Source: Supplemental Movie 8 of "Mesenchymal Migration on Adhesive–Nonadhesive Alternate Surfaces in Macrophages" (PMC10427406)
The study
The authors print glass with alternating stripes of fibronectin (FN, adhesive) and PEG (protein-repelling, nonadhesive), film macrophages on them, and study the role of podosomes, which are small actin-rich adhesion structures.

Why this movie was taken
It is a close look at the front of one live cell, a primary macrophage (mouse peritoneal, by the methods), with no drug treatment mentioned. Left panel: DIC (grey) with the FN stripe in red, presumably from dye-tagged FN; the grey areas outside the red stripes are PEG. By the scale bar the FN stripe is about 20 µm wide and the PEG gap about 40 µm. Scale bar 10 µm. Right panel: enlarged DIC view of what appears to be the white-boxed area at the cell's edge, scale bar 1 µm. No actin label is shown. The printed clock runs from 0 to 900 s; the interval is probably about 10 s (inferred), and some frames are repeats.

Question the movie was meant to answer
How do the cell's edge and the surface texture of the thin region next to it change over time on PEG, and are the two related?

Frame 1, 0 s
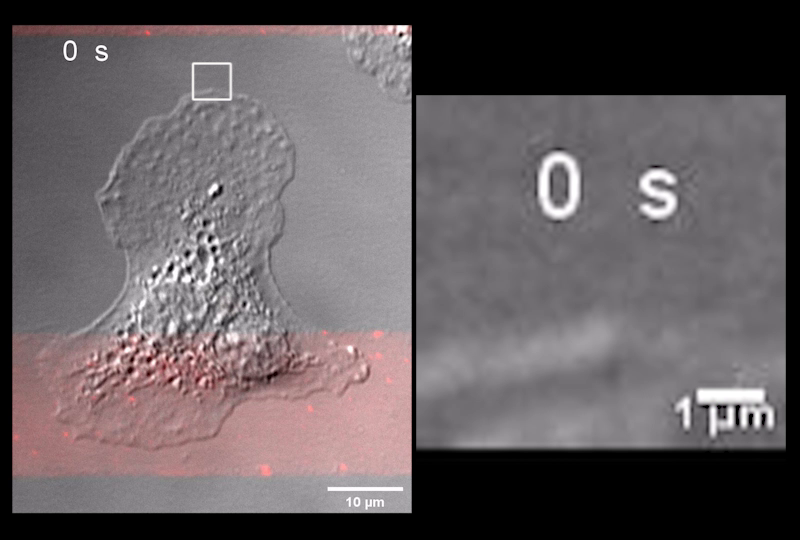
A macrophage is straddling two surfaces. Its vesicle-packed body sits across the border of the fibronectin stripe, while a broad, thin lamella reaches about 30 µm over PEG, leaving under 10 µm to the next stripe. On fibronectin, integrins can bind the matrix and link it to actin. PEG resists protein adsorption and offers few such ligands, so a sheet spread this far raises the question of what supports it. The concave sides of the neck, which flare into the stripe border, suggest a cortex under tension and anchored on fibronectin.

Macrophage fronts generally advance when Arp2/3-driven actin polymerisation pushes the membrane forward, and retract when retrograde flow and myosin contraction outpace it. Macrophages also build podosomes, actin cores about a micrometre or less across, ringed by integrins and adaptor proteins, which turn over within minutes. The lamella on PEG is studded with small bumps of about that size. They may be podosomes, but DIC shows only optical relief, so membrane folds or small vesicles remain possible.

At this moment the front is a thin, low rim just inside the boxed region, with bare PEG ahead. One frame cannot show whether it is advancing; the test is whether new bumps form as the edge moves, and in what order.

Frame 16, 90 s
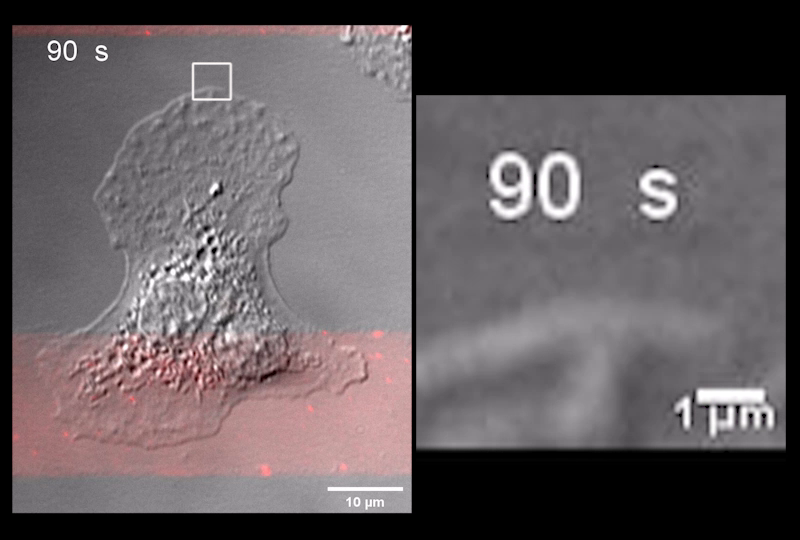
The macrophage is pushing its front slowly outward over PEG. The boxed edge gains only 0.1 to 0.4 µm in 90 s, first mainly along one flank, while the faint stretch beside it fills in to a continuous rim. The lamella is gaining more elsewhere: the shoulder and flank on one side move out by about 0.7 to 1 µm, and parts of the opposite flank by a similar amount, whereas the neck and the fibronectin-side margin hold. The sheet is therefore widening on several fronts. This fits local actin polymerisation slightly outpacing retrograde flow, with fibronectin probably still the main anchor.

The thin zone behind the rim also gains relief. A raised spot becomes distinct at about 60 s, roughly 1 µm behind the edge, and by 90 s it has become a ridge reaching the rim, where the edge now bows outward. The spot thus precedes this small bulge, hinting that structure and protrusion are coupled, though one event cannot establish cause. A nascent podosome could begin this way, but the elongated shape equally suggests a membrane fold or radial actin bundle. Whether it persists as the edge moves on should help separate these.

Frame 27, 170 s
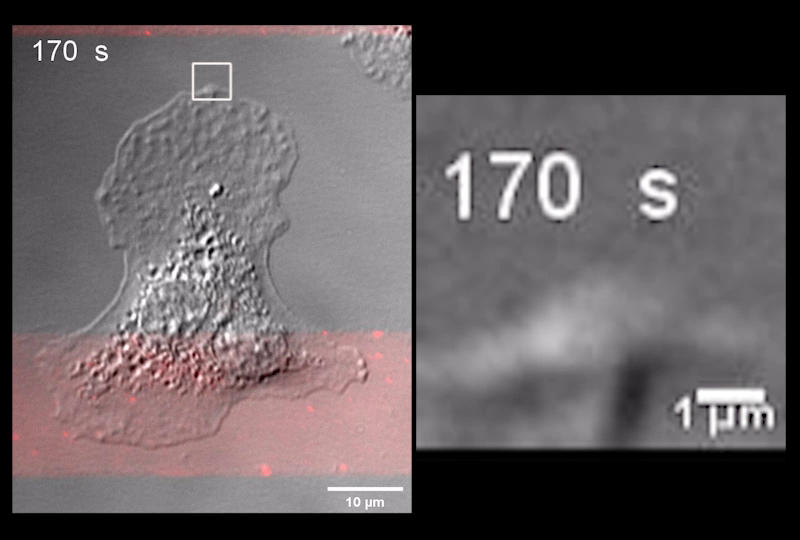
The macrophage is concentrating its advance over PEG where the ridge meets the rim. From about 120 to 140 s the edge there sharpens into a small point and its rim gains relief, while the neighbouring flank turns faint. By 170 s the point has broadened into a blunt, thicker swelling with a faint fringe ahead. The net gain is only a few tenths of a micrometre, and most of the lamella's outline moves no more than that.

The ridge's steep, dark-shaded side deepens and stays within about 0.2 to 0.3 µm of its place for over a minute, although its bright side has softened by 170 s. That steadiness need not mean attachment. Relief across the lamella is creeping inward at only about 0.1 µm per minute, within the slow flow reported for the lamellum of other cells (0.05 to 2.5 µm/min, PMC2535565), so freely carried actin would also barely move in this time, and flow along a radial ridge would not show. An anchored actin bundle, a podosome or a fold under tension all remain possible. Likewise, the swelling may be new actin assembly, or a small ruffle lifting where PEG offers little grip. Ridge and protrusion now coincide again, strengthening the link without proving cause.

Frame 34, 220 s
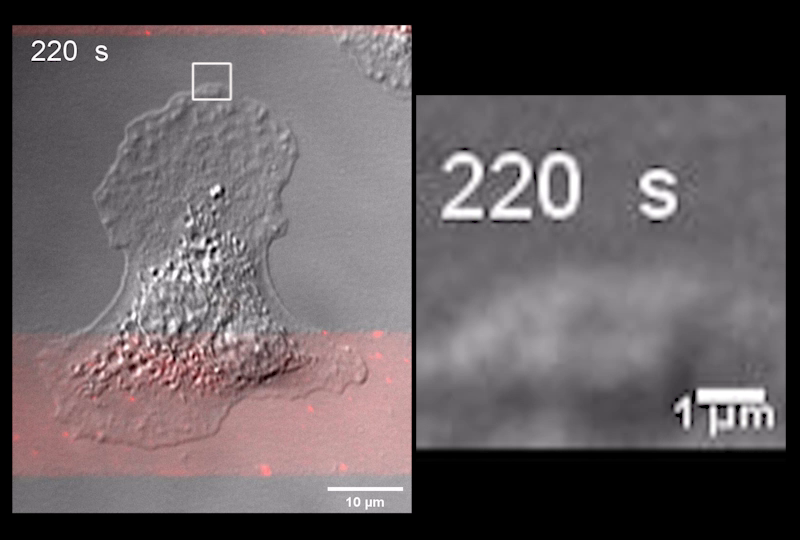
The macrophage turns its narrow protrusion into a broad one. The swelling gains relief until 180 s, then spreads sideways, and by 210 to 220 s it is a low, thin shelf along much of the boxed front. The tip gains only about 0.1 µm, while both shoulders advance by about half a micrometre. Branched actin growth spreading along the membrane could produce this, as could a ruffle flattening onto PEG.

The ridge behind it does not persist: its steep side is sharp at 180 s, blurred by 200 s and nearly gone by 210 s. Fainter shading then sits about half a micrometre to the side, either a shifted remnant or a new structure. A podosome or actin bundle may have disassembled, or a fold may have smoothed out as the sheet spread. Losing the feature within about 30 s is fast for a podosome: macrophage podosomes elsewhere last about ten minutes on average (PMC5802837). Bumps across the lamella also soften, though a slight focus shift could contribute, so widespread disassembly is unproven.

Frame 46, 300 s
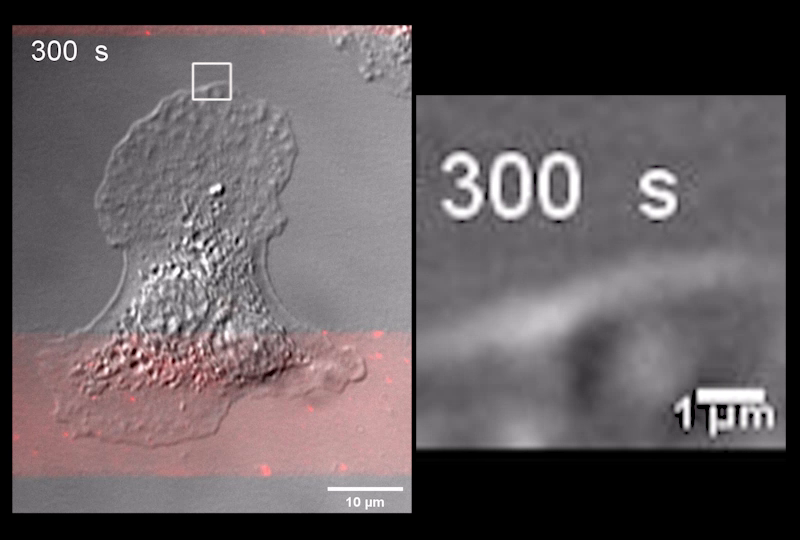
The macrophage largely consolidates its front and builds a new structure behind it. The shelf stops spreading evenly: its far shoulder gains about 0.3 to 0.4 µm, while the stretch nearer the old ridge holds or slips back slightly. By 290 to 300 s the diffuse shelf has resolved into a narrow, continuous rim, as if the sheet's margin had thickened or lifted.

A dark furrow appears at 240 s and deepens to 300 s, bordering a roundish spot nearly 1 µm across and about 1 µm behind the edge. Both shift about 0.2 µm sideways in a minute, and the furrow moves about 0.15 µm inward. That is no slower than the rest of the sheet, whose relief drifts inward at roughly 0.15 µm per minute, while relief in the lamella on fibronectin drifts the opposite way, also toward the body. Such centripetal flow suggests that actin is being drawn inward on both surfaces, so the spot looks carried rather than fixed. A podosome drifting with the network, or a fold or dip behind the raised rim, would fit. Here relief follows spreading, the reverse of the first event, so the coupling may run in a cycle.

Bumps across the lamella look crisp again, so their earlier softening was not lasting disassembly and may have been partly focus.

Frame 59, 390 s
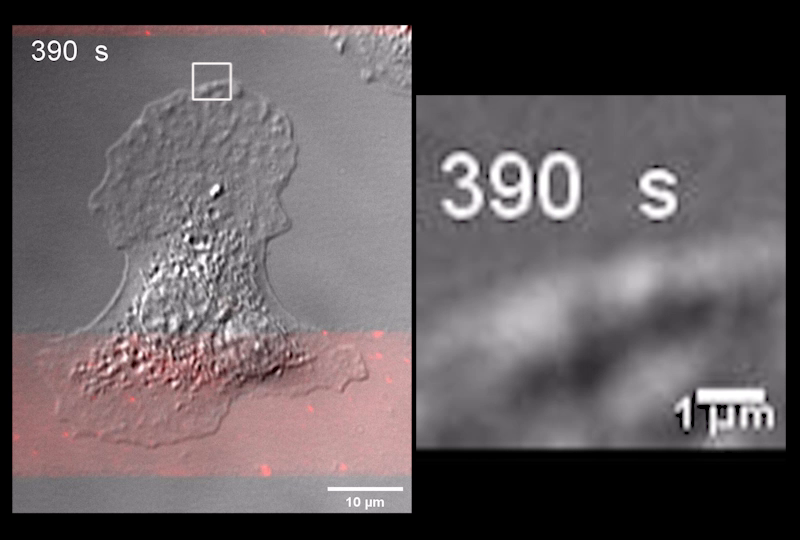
The macrophage extends one shoulder of its front over PEG while the rest mostly reworks itself. Within the boxed edge the gain is about 0.1 to 0.2 µm, rising to about half a micrometre at the far shoulder, and just beyond it the margin swells out as a new lobe, gaining nearly 1 µm. On the opposite part of the rim, relief peaks at about 330 to 340 s without comparable advance. By 380 to 390 s the rim is broken into brighter knots, suggesting uneven actin build-up or a slight lift into a ruffle.

The spot behind it condenses by about 330 s, then elongates, yet stays within roughly 0.25 µm of its place for 90 s, while the furrow beside it moves about 0.35 µm inward. The whole lamella's relief is flowing inward at nearly 0.2 µm per minute, so both keep pace with the sheet to within error and neither shows local anchorage. From 330 s new shading appears on both sides of the original furrow, and by 380 s it forms a nearly continuous trough parallel to the rim. That pattern fits a dip behind a raised margin, or a transverse actin arc, so the shading cannot all be assigned to one podosome.

Elsewhere, the lamella's flanks become more scalloped, with small lobes on both sides, so protrusion over PEG is local rather than uniform.

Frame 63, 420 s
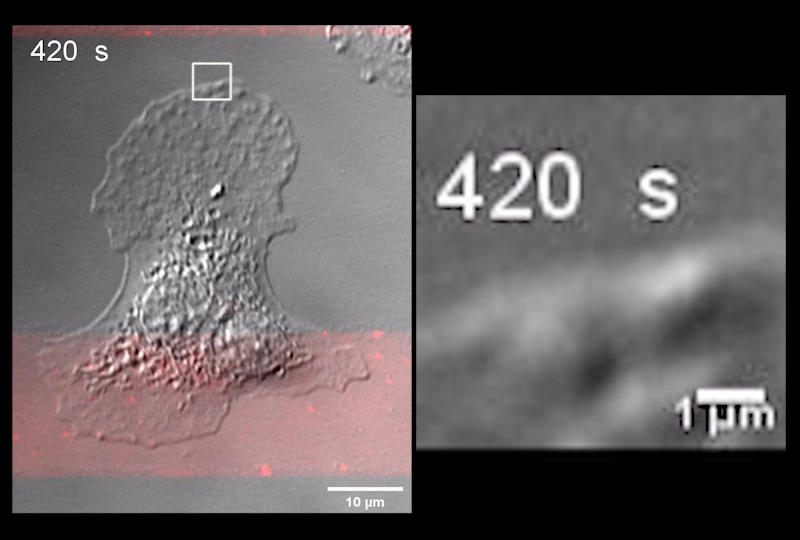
The macrophage redistributes relief along its front while pushing out only slightly. One knot on the rim softens over 30 s, while its neighbour brightens, elongates and travels about half a micrometre sideways along the margin. The edge beside this second knot gains perhaps 0.1 µm, and elsewhere it nearly holds. A patch of actin assembly spreading laterally along the membrane could do this, as could a small ruffle rolling along the margin. Strong relief here brings little local advance.

The trough behind breaks into two patches by 420 s. This weakens the idea of one continuous actin arc. The patch behind the travelling knot shifts the same way but only about half as far or less, so it may be partly the shaded back of the raised rim. The other condenses into a compact dip close to its original place.

Near the neck, a lobe on one flank becomes a small knob. Its tip pushes outward over PEG by about 0.8 µm in 30 s while the membrane just above it draws in. The macrophage is thus protruding there and withdrawing beside it at the same time, perhaps by focal actin assembly within a shrinking lobe.

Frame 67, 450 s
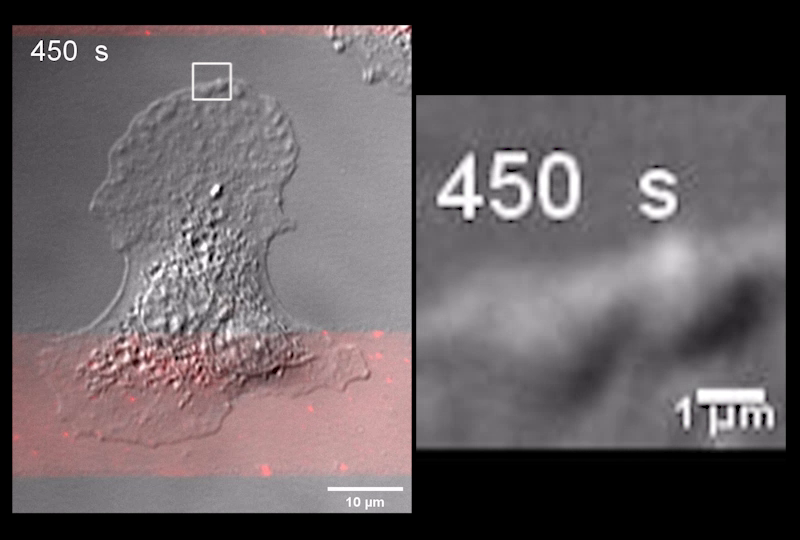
The macrophage stops moving its raised patch sideways and turns it into a small forward protrusion. The elongated knot on the rim peaks in relief at 430 s, then by 440 s contracts to a compact spot that bulges outward. The edge there gains about 0.3 to 0.4 µm, while the rest of the boxed front changes little. Actin assembly focused at one point would fit, as would a ruffle collapsing into a local peak.

The dip that looked compact at 420 s keeps its inner end within about 0.2 µm but lengthens toward the rim. The other dark patch shifts about a third of a micrometre further sideways while the knot moves forward and slightly back the other way, so it is a feature of its own and not just the shaded back of the rim. Between them, a radial ridge now leads to the bulge, recalling the arrangement near 90 to 140 s. An actin bundle or a tensed fold fits this shape better than a round podosome. The lamella's softer bumps may reflect a slight focus shift.

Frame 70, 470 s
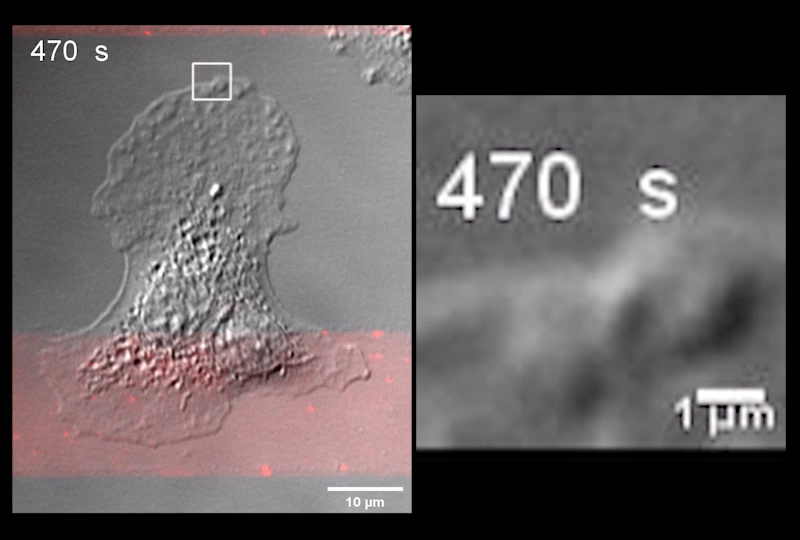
The macrophage makes its fastest advance so far, as its pointed protrusion widens into a broader lobe. By 460 s the compact knot has stretched into an oblique streak. By 470 s its front is a low, faint margin. The former tip has gained only about 0.2 to 0.4 µm, but the stretch beside it on the quieter side has jumped about 0.6 µm over PEG in 20 s, close to 2 µm per minute. Farther along that flank the edge barely moves. This resembles the rise-then-spread sequence of 180 to 220 s, but faster. Actin assembly that starts at a point and spreads along the membrane would fit, as would a small ruffle flattening forward; laying down a lifted fold could give such a sudden gain without new polymerisation at that rate.

Behind the lobe, the long dip splits into two spots just over 1 µm apart, its inner end still within about 0.2 µm of its place, while the dark patch across the ridge becomes more compact. Separate spots of this size and stability suit podosome-like units somewhat better than the single bundle or fold I favoured at 450 s, though a buckled membrane could break up similarly.

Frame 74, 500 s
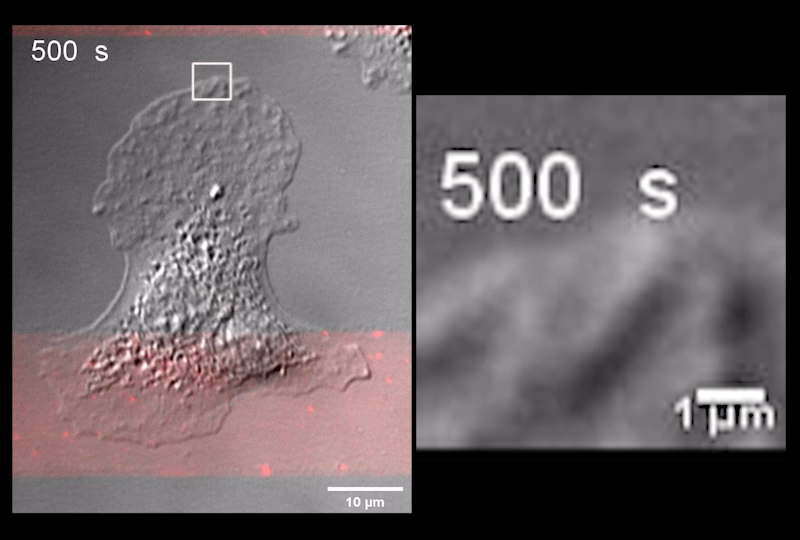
The macrophage now advances beside its lobe, filling in the shallow notch between the lobe and the quieter flank. This stretch gains up to about half a micrometre, much of it by 480 s, and a raised patch with a dark dip behind it appears on the flank as it moves. The lobe's own tip gains less. Lateral spread of branched actin assembly would explain this, as would membrane tension smoothing a concave edge.

Behind the lobe, the two spots join by 490 s into one straight furrow more than 2 µm long. Its inner end shifts by no more than about 0.3 µm, while its outer end lengthens toward the margin. This undercuts my preference at 470 s for separate podosome-like units: a radial actin bundle or a tensed fold now fits better, although podosomes beneath it cannot be excluded. The flank's relief appears together with its advance, so this event supports a link between texture and edge without showing which leads.

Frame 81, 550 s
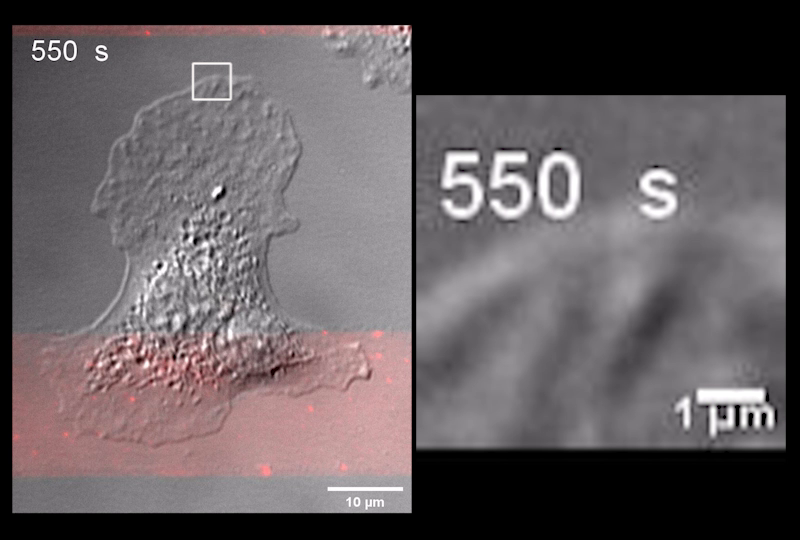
The macrophage smooths its front into a continuous low arc while reorganising the sheet behind it. The flank beside the lobe gains roughly 0.2 to 0.3 µm over PEG, but the tip barely advances. The bright crest, which reached the tip at 500 s, fades and sits further back, separated from the margin by a thin rim. This fits actin growth now spread along the edge, or a small ruffle flattening.

Behind the rim, a fainter second trough emerges beside the long furrow from about 520 to 530 s, and by 550 s several roughly radial ridges lie about 1 to 1.5 µm apart. The furrow shortens, turns more radial and drifts about 0.4 µm sideways. I therefore overstated how fixed it was: it is not firmly pinned along its length. Parallel, drifting ridges suit radial actin bundles or wrinkles better than isolated round podosomes, although linked podosomes remain possible. Texture keeps changing while the edge advances little, so their coupling is loose here.

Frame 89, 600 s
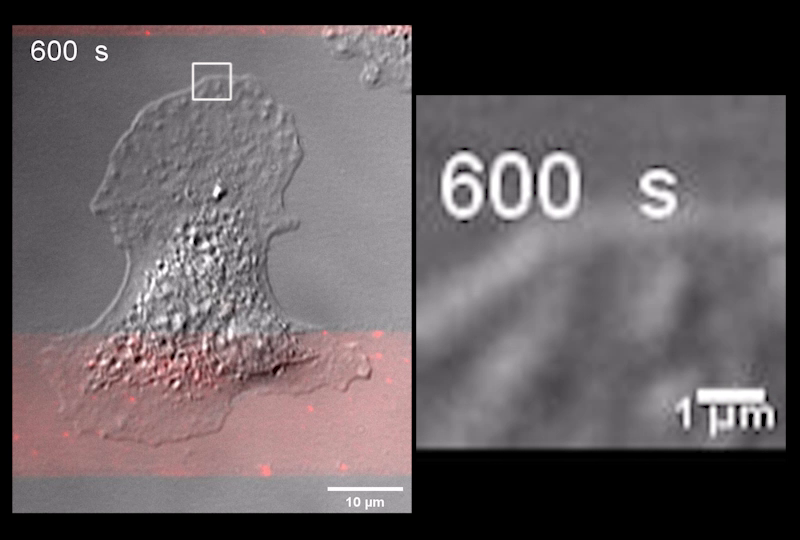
The macrophage's front over PEG nearly stalls while the structure behind it reorganises. The boxed rim flattens: the shoulder farther from the quieter flank gains perhaps 0.2 µm, while that flank holds or slips back slightly and gains relief, suggesting a lifted or thickened margin.

By 570 s the long furrow has broken up, leaving a roundish bump just under 1 µm across, with a compact dark side, about 1 µm behind the edge. It stays within roughly 0.2 to 0.3 µm of its place until 590 s, then narrows toward the rim as its shading fades at 600 s. Its size is that of a podosome, but its roundness lasts only about half a minute, against a mean podosome lifetime of about ten minutes in cultured macrophages (PMC5802837). A fold or bundle breaking up fits this brevity better, although a podosome could persist while its relief fades. A radial ridge remains beside it. Relief thus appears and fades with little advance, again loosening the coupling.

Elsewhere, one flank fills in its scallops. The knob near the neck thins to a finger as the membrane beside it draws in; its tip gains only about 0.1 to 0.3 µm, so narrowing rather than extension now shapes it.

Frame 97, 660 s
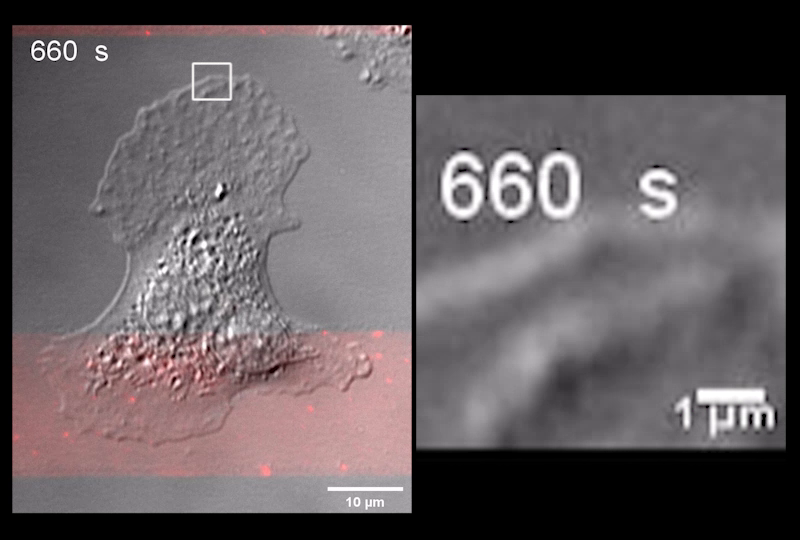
The macrophage reshapes its front over PEG and raises a curved ridge behind it. The boxed flank farthest from the tip gains about 0.4 µm, fairly steadily, while the bend nearer the tip slips back by about 0.3 µm and the tip holds. The margin straightens, as if protrusion and retraction were balanced differently along it.

The roundish bump has faded by 620 s, well short of the minutes a podosome usually lasts. The radial ridge beside it persists, sharpens from about 640 s and, by 660 s, bends and lengthens into an arc roughly parallel to the rim, about 1 µm behind it, with a deep dark inner side. A transverse actin bundle gathered by myosin could do this, as could a fold where the sheet is compressed, or merging podosomes. The flank begins advancing before this relief strengthens, so here texture does not lead.

Across the lamella, bumps look crisper and the flanks more scalloped; focus may contribute to the former.

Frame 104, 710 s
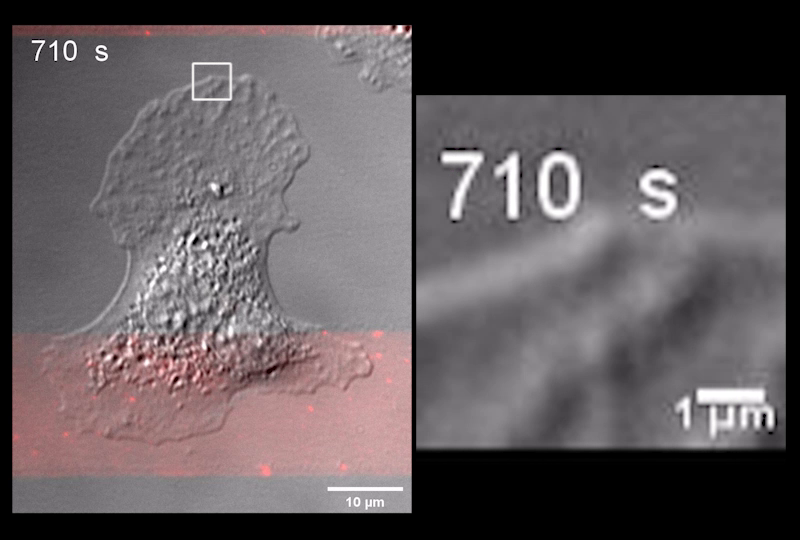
The macrophage dismantles the curved ridge behind its front while the boxed edge over PEG nearly stops. The flank that gained 0.4 µm by 660 s now holds. Only the bend toward the tip gains, perhaps 0.2 µm, and its rim grows crisper by 710 s, suggesting local actin build-up or a slight lift.

The arc keeps its shape at 670 s. By 690 s its inner bright side is fading and its dark side is dividing, and by 710 s two dark patches lie nearly 1 µm apart. The inner patch slides about 0.4 µm inward in these 50 s, and the bright crest beside it also slips inward, as a transverse actin arc would if myosin were drawing it back. The outer patch instead joins a straight trough slanting toward the rim, beside a narrow ridge. Part of the structure is thus carried inward while the rest realigns, so a single intact arc does not explain everything; remodelled bundles, podosomes turning over or a shifting fold remain possible. Strong reorganisation with little advance again makes the coupling loose.

Near the neck, the finger's outer end stays in place and darkens into a blunter knob. The opposite flank looks smoother.

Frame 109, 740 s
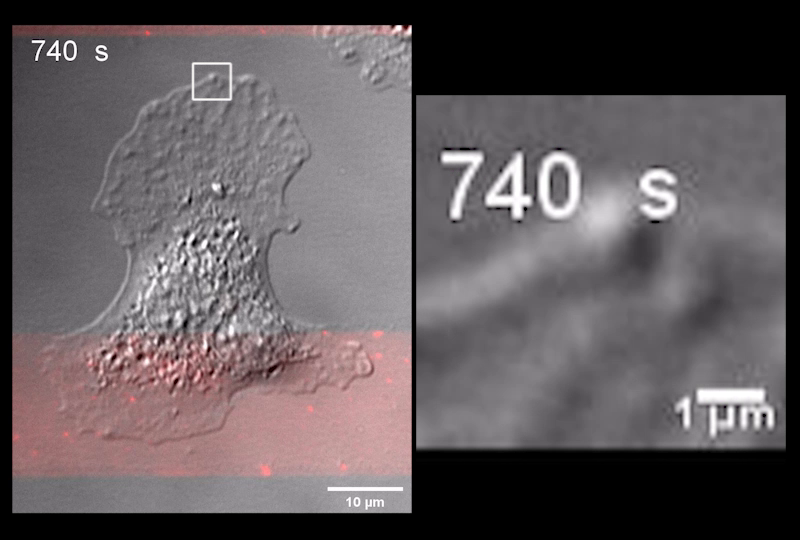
The macrophage concentrates relief into one point on its front and makes a small new protrusion there. The bend that was gaining at 710 s thickens by 720 s, then condenses into a compact knot by 740 s. It moves about 0.2 to 0.3 µm further over PEG, while the adjoining flank holds or slips back slightly. Focal actin assembly would fit, as would a ruffle lifting where the sheet grips poorly; this resembles the knot of 430 to 440 s.

A dark dip forms behind the bend by 720 s and deepens as both shift outward, so relief and protrusion build together here, with neither clearly leading. Because the dip travels with the knot, it may simply be its shaded back.

The neighbouring trough briefly becomes one straight furrow at 720 s, then loses its inner half. Its outer part condenses into a patch near its 710 s position, beside a short ridge. An actin bundle shortening, a fold relaxing or a podosome at its outer end could leave this.

